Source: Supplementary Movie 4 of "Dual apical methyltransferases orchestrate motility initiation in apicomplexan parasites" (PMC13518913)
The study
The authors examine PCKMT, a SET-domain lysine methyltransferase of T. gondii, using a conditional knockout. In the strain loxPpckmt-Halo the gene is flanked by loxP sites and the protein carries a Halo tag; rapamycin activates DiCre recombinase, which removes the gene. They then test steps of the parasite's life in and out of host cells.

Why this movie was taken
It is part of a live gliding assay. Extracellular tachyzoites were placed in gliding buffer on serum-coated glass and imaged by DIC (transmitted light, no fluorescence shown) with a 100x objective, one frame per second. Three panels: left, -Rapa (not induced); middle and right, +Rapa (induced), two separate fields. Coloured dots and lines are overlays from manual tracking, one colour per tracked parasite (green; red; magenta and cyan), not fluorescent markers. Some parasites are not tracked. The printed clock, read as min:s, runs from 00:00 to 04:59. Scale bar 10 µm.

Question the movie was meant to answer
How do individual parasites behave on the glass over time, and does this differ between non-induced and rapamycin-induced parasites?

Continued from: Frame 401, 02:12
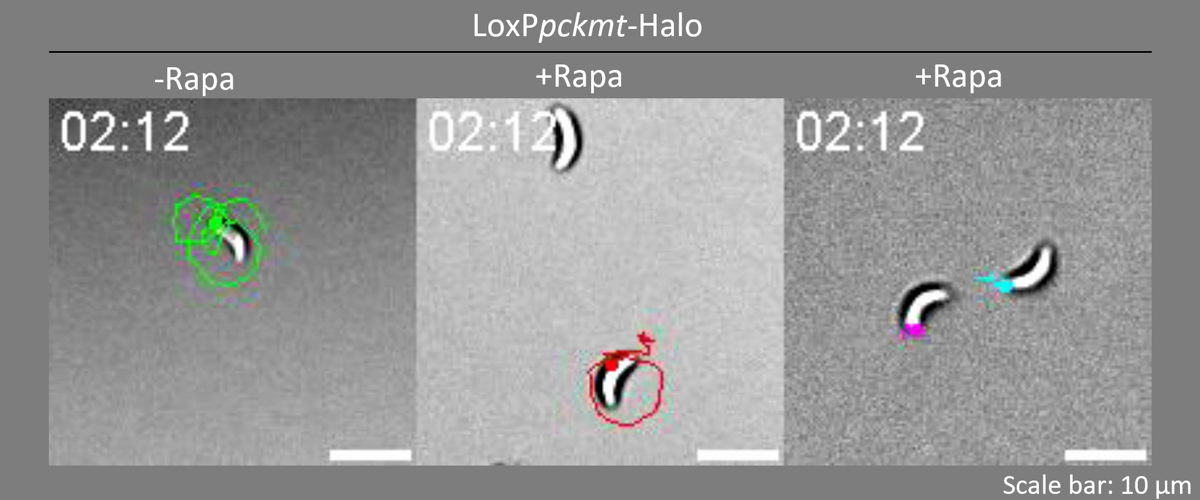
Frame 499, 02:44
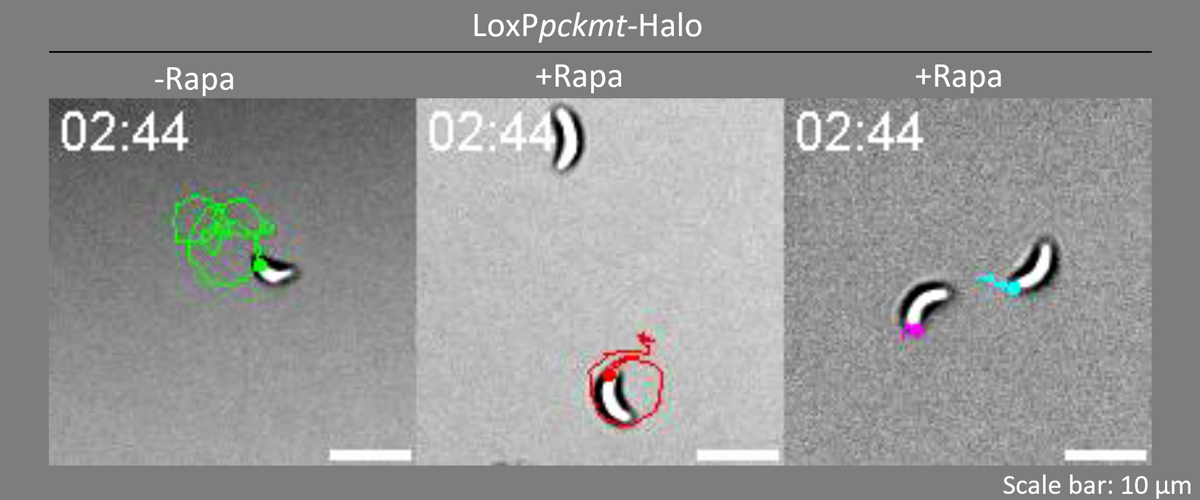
The non-induced parasite turns largely on the spot, then converts the turning into two strong forward pushes that carry it clear of its earlier loops. Its rear moves only 1–2 µm per 5 s until 147 s, while the body foreshortens at 136–137 s and the front swings counterclockwise, probably by rearing on posterior adhesions. The rear then advances about 5 µm by 153 s, pauses as the front swings to nearly the opposite side, and travels another 5–6 µm by 164 s. Both pushes follow views with the body bent away from its usual turn and pass through a foreshortened stage, so rolling and lifting probably set up the contact that lets myosin A pull.

The moving induced parasite stays still until about 148 s, slides about 3 µm with a 45° counterclockwise turn by 151 s, then stops. This pause, some 15–20 s, is shorter than the last, so its halts vary rather than lengthen steadily; intermittent activation or adhesion still fits. One other induced cell turns by roughly 8° while creeping about 0.5 µm; none of the others glides freely.

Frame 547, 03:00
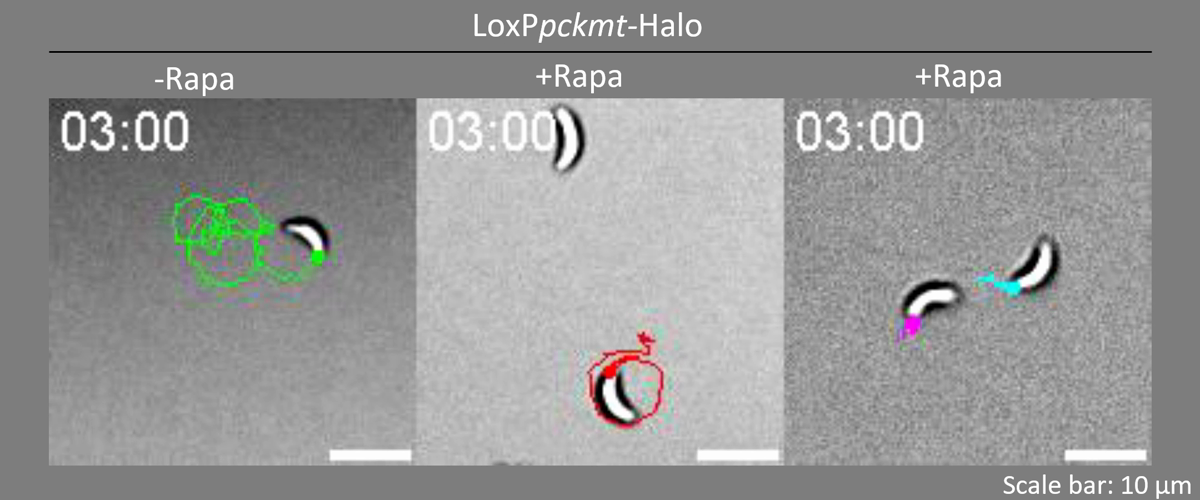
The non-induced parasite sustains forward gliding for longer than in the previous interval, tracing roughly half of a new counterclockwise circle beside its old loops. Its rear advances about 8–9 µm in 16 s (about 0.5 µm/s), mostly at a fairly even pace until 177 s. Meanwhile the body bends away from the turn at 166 s, along it at 169 s and away again at 172 s, so it probably rolls without losing traction. This suggests myosin A can keep pulling as the contact site shifts around the cell. The body then foreshortens, and by 180 s its front has swung round to lie along the circle while the rear almost stops, separating steering from traction once more.

The previously moving induced parasite stays in place, extending its halt to about 27 s, still within its earlier range. One induced parasite in the other field pivots by roughly 15–20° and shifts about 1 µm, which could be weak motor force or loose attachment but is not sustained gliding; the rest stay still.

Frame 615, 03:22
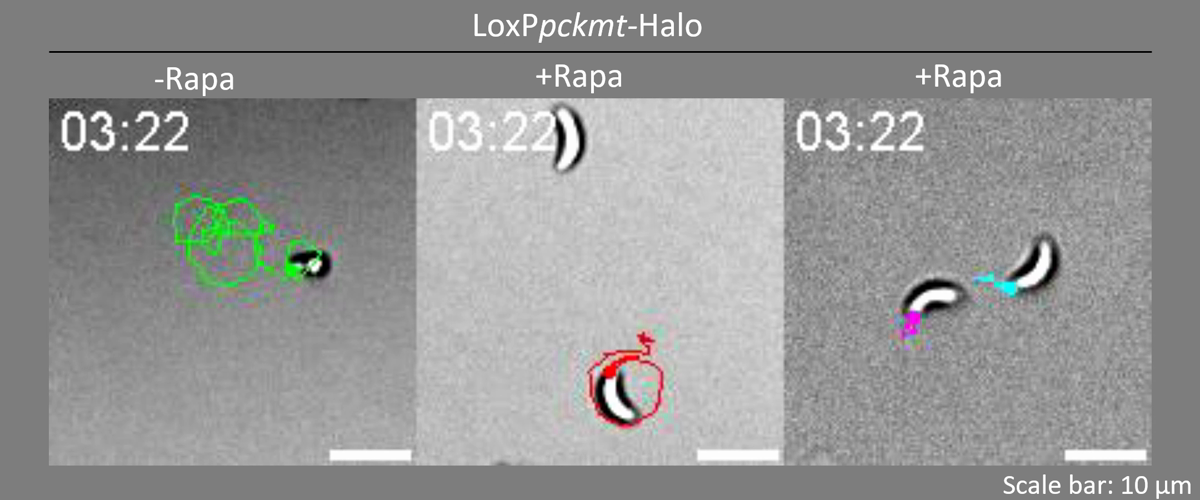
The non-induced parasite trades forward travel for turning, swinging its front through nearly two-thirds of a counterclockwise turn while its rear traces a tight arc. The rear covers roughly 9–10 µm in 22 s (about 0.4 µm/s) but nets only about 4 µm, moving fastest at 183–187 s and creeping after 195 s. The body bends away from the turn at 183 s, foreshortens at 185 s, lies nearly straight at 187 s, bends away again at 191 s, foreshortens at 193 s, bends away by 199 s and is foreshortened once more at 202 s. So the front probably rears every 8–9 s, as it did early on, and each time it lands further round, with posterior adhesions increasingly acting as a pivot. Myosin A may still be working, with its force spent on rotation rather than translation.

The induced parasite that had glided stays in place, so its halt reaches about 50 s and now exceeds the earlier 35 s maximum. It still cannot be told from a long reversible pause. The other induced parasites do not glide, and the slight pivoting seen in one earlier does not develop into traction.

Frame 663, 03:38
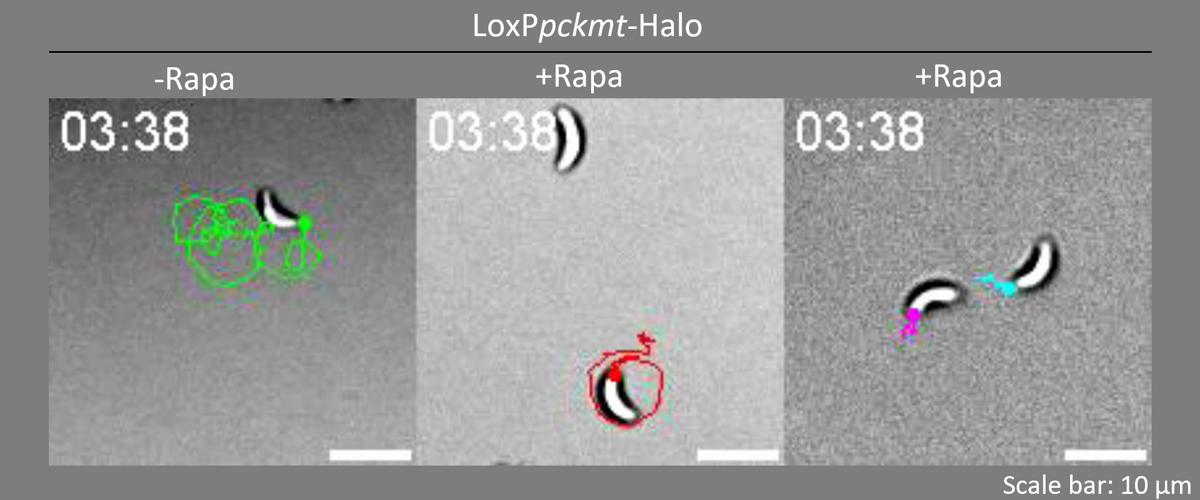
The non-induced parasite goes from pivoting on its rear to gliding forward, leaving the tight loop it had been tracing. Its front comes down by 205 s, with the body lying along the counterclockwise turn, while the rear moves only about 1 µm until 210 s. By then the body bends away from the turn, and the rear then advances about 5–6 µm in 8 s (roughly 0.7 µm/s, close to its early speed). The body foreshortens at 213 s, bends along the turn at 215 s and away from it at 218 s, so it probably keeps rolling and lifting under traction. Full gliding force therefore remains available after more than three minutes; the slow phases probably reflect where adhesions grip rather than an exhausted motor. At 217–218 s part of a second, untracked non-induced parasite appears at the edge of this field, so another cell has moved there, by gliding or drift.

The induced parasite that had glided stays in place, apart from a small shift of its tracking marker, extending its halt to about 65 s. This could be declining activation or a very long pause. The other induced parasites also stay still, keeping their crescent shape without sustained traction.

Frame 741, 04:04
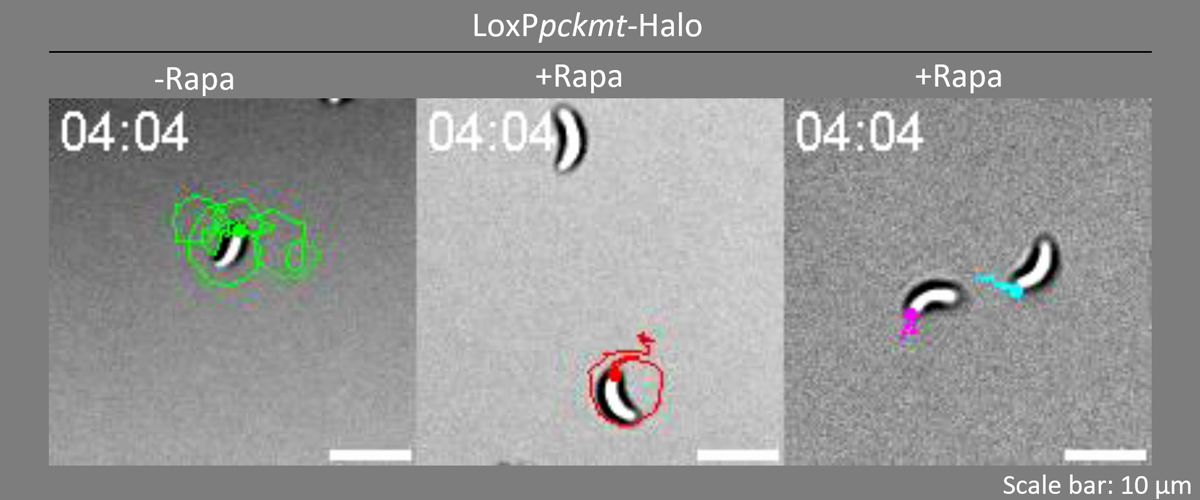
The non-induced parasite glides back over its earlier tracks, but its traction fades as steering takes over. Its rear moves about 3.5 µm by 223 s (roughly 0.7 µm/s), then only 1–2 µm per 4 s until 240 s, and barely at all by 244 s. Meanwhile the front swings about 90° counterclockwise. The body bends away from the turn at 227 s, is strongly foreshortened at 231 s and lies down nearly straight by 235 s, so it probably reared and pivoted on posterior adhesions. It bends away from the turn again at 244 s, which suggests slight rolling in place. Earlier slow phases like this gave way to strong pushes, so limited surface contact still explains this one better than motor exhaustion.

The induced parasite that had glided stays still, extending its halt to about 90 s, far beyond its earlier pauses. That makes a lasting loss of activation or adhesion likelier, without proving it or tying it to PCKMT. The other induced parasites show no gliding.

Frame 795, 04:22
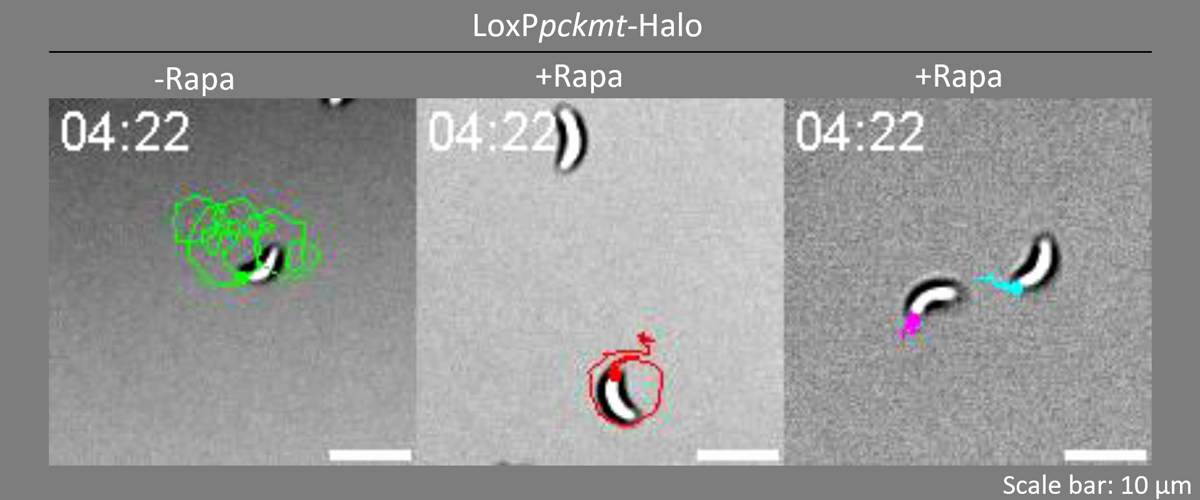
The non-induced parasite regains modest traction after its near-standstill, then stops again and rolls into a new heading. Its front first swings about 35° clockwise by 246 s, while the body bends away from the usual turn. By 250 s the body is straighter and the front has swung more than 100° counterclockwise as the rear advances about 2 µm. The rear then creeps 2–3 µm by 256 s and pauses for about 2 s. By 262 s the curvature has flipped to lie along the turn, the front has swung roughly another 90° counterclockwise, and the rear has moved only 1–2 µm. The whole interval averages about 0.4 µm/s. This recovery weakens motor exhaustion as an explanation; rolling probably shifts where adhesions contact the glass, so myosin A alternately turns and propels the cell.

The induced parasite that had glided remains still, extending its halt to nearly 110 s and making lasting loss of activation or adhesion somewhat likelier. The other induced parasites do not glide either; one shows only a tracking-marker shift.

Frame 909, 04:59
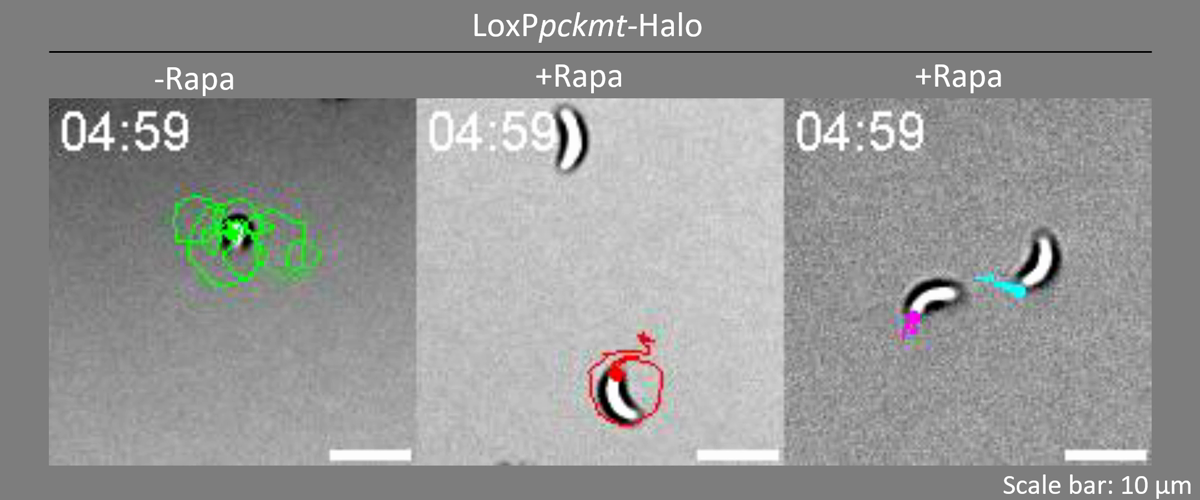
The non-induced parasite glides round half a loop, then turns mainly on the spot, ending with the body upright or nearly so. The front swings slightly clockwise by 267 s over a nearly fixed rear. By 281 s it has swung roughly 150–180° counterclockwise, the rear has advanced some 6 µm, and the curvature has flipped to lie along the turn. The body foreshortens at 286–287 s, lies down again by 288–290 s with its front more than 100° further round, and is then strongly foreshortened from about 292 s to the end. The rear shifts only about 1 µm at a time in this phase, probably because posterior adhesions anchor it as myosin A keeps turning it. This resembles twirling, though these views cannot prove continuous rotation. The second non-induced parasite, only partly visible at the field edge, recedes by about 288 s.

The induced parasite that had glided never restarts, with its halt reaching nearly 150 s. One cell in the other field has, over the whole five minutes, crept 4–5 µm and turned about 60° counterclockwise along its own curve, marked end trailing, which may be very slow gliding. Its neighbour has shifted under 3 µm and turned about 20° the other way, partly back and forth. Overall, gliding persists without induction but is absent, very slow or intermittent in the induced cells followed here. This fits PCKMT supporting the initiation or maintenance of motility, but one tracked non-induced cell and unverified excision cannot establish that or the mechanism.

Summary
Toxoplasma* tachyzoites are thought to glide by secreting adhesins at the apex and drawing them rearward with actin and myosin A. Where the adhesins grip probably decides whether the force propels, rolls or pivots the curved body. The non-induced parasite was moving from the first seconds, nearly closed a circle about 10 µm across by 00:38, and kept moving throughout, its rear covering roughly 150 µm. It rolled, probably reared and swung its front about every 8 s until 01:43, then less regularly, with a similar rhythm again near 03:00. Its speed varied (about 0.8 µm/s early, often 0.4, again 0.7 around 03:38), and it ended foreshortened, pivoting at 04:59. One induced parasite only swivelled until about 00:29. It then glided in bursts along one circle, with further runs near 01:28, 02:10 and 02:30, before staying still for the last two and a half minutes. In the other field, one induced cell crept 4–5 µm and turned about 60° over five minutes; its neighbour shifted less than 3 µm, partly back and forth. The untracked induced cell that stayed in view only shifted slightly, and another jerked almost out of view at 00:07.

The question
Partly. The parasites shown do differ. The non-induced one glides repeatedly and leaves many overlapping loops (00:41, 01:28, 03:22, 04:59). One induced parasite makes about one and a quarter turns, restarts after long pauses and then stops (same place at 03:22 and 04:59), while the two tracked in the other field move at most very slowly. Induction is therefore associated with absent, slow or intermittent gliding, rather than a uniform block. This movie has one tracked non-induced cell (a second only touches the field edge from 03:37) and no excision readout, so alone it cannot show how frequent the difference is or that PCKMT causes it. The study's companion gliding movie strengthens the link: an induced parasite with PCKMT restored glides vigorously, while one with a catalytically inactive copy creeps slowly round one circle, again one tracked cell each.

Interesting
First, the induced glider alternates halts with productive bursts, so activation or adhesion may fail while the motor still works; I am moderately confident of the pattern, less of the cause. Loss of another apical protein, Pcr2, leaves parasites motile but fitful, with long pauses (PMC9436145). In the study's egress movie, the PCKMT-depleted vacuole loses its luminal marker about when the control does (near 01:17 and 01:25), yet its parasites stay clustered. This suggests membrane-lysing secretion can still occur, much as loss of AKMT blocks motility but spares microneme secretion (PMC3164638). Halo labelling to identify cells lacking PCKMT, calcium imaging, microneme-secretion assays and actin reporters could separate the steps.

Second, the non-induced parasite flips its curvature and probably rears, whereas the induced glider follows its curve without visible flips. This is probably ordinary variation between helical and circular gliding, because the parental parasite in the companion movie also makes many smooth laps along its own curve. Confidence is moderate; many cells and an apical marker would test it.

Third, the slow cell in the other field moves along its own curve with the marked end trailing, as the induced glider does. It and its neighbour move at different times and turn in opposite senses, so common drift explains little of this. Very weak motor force is possible, as is loose attachment. Confidence is low; fixed beads, an actin inhibitor and flow-detachment assays would help.

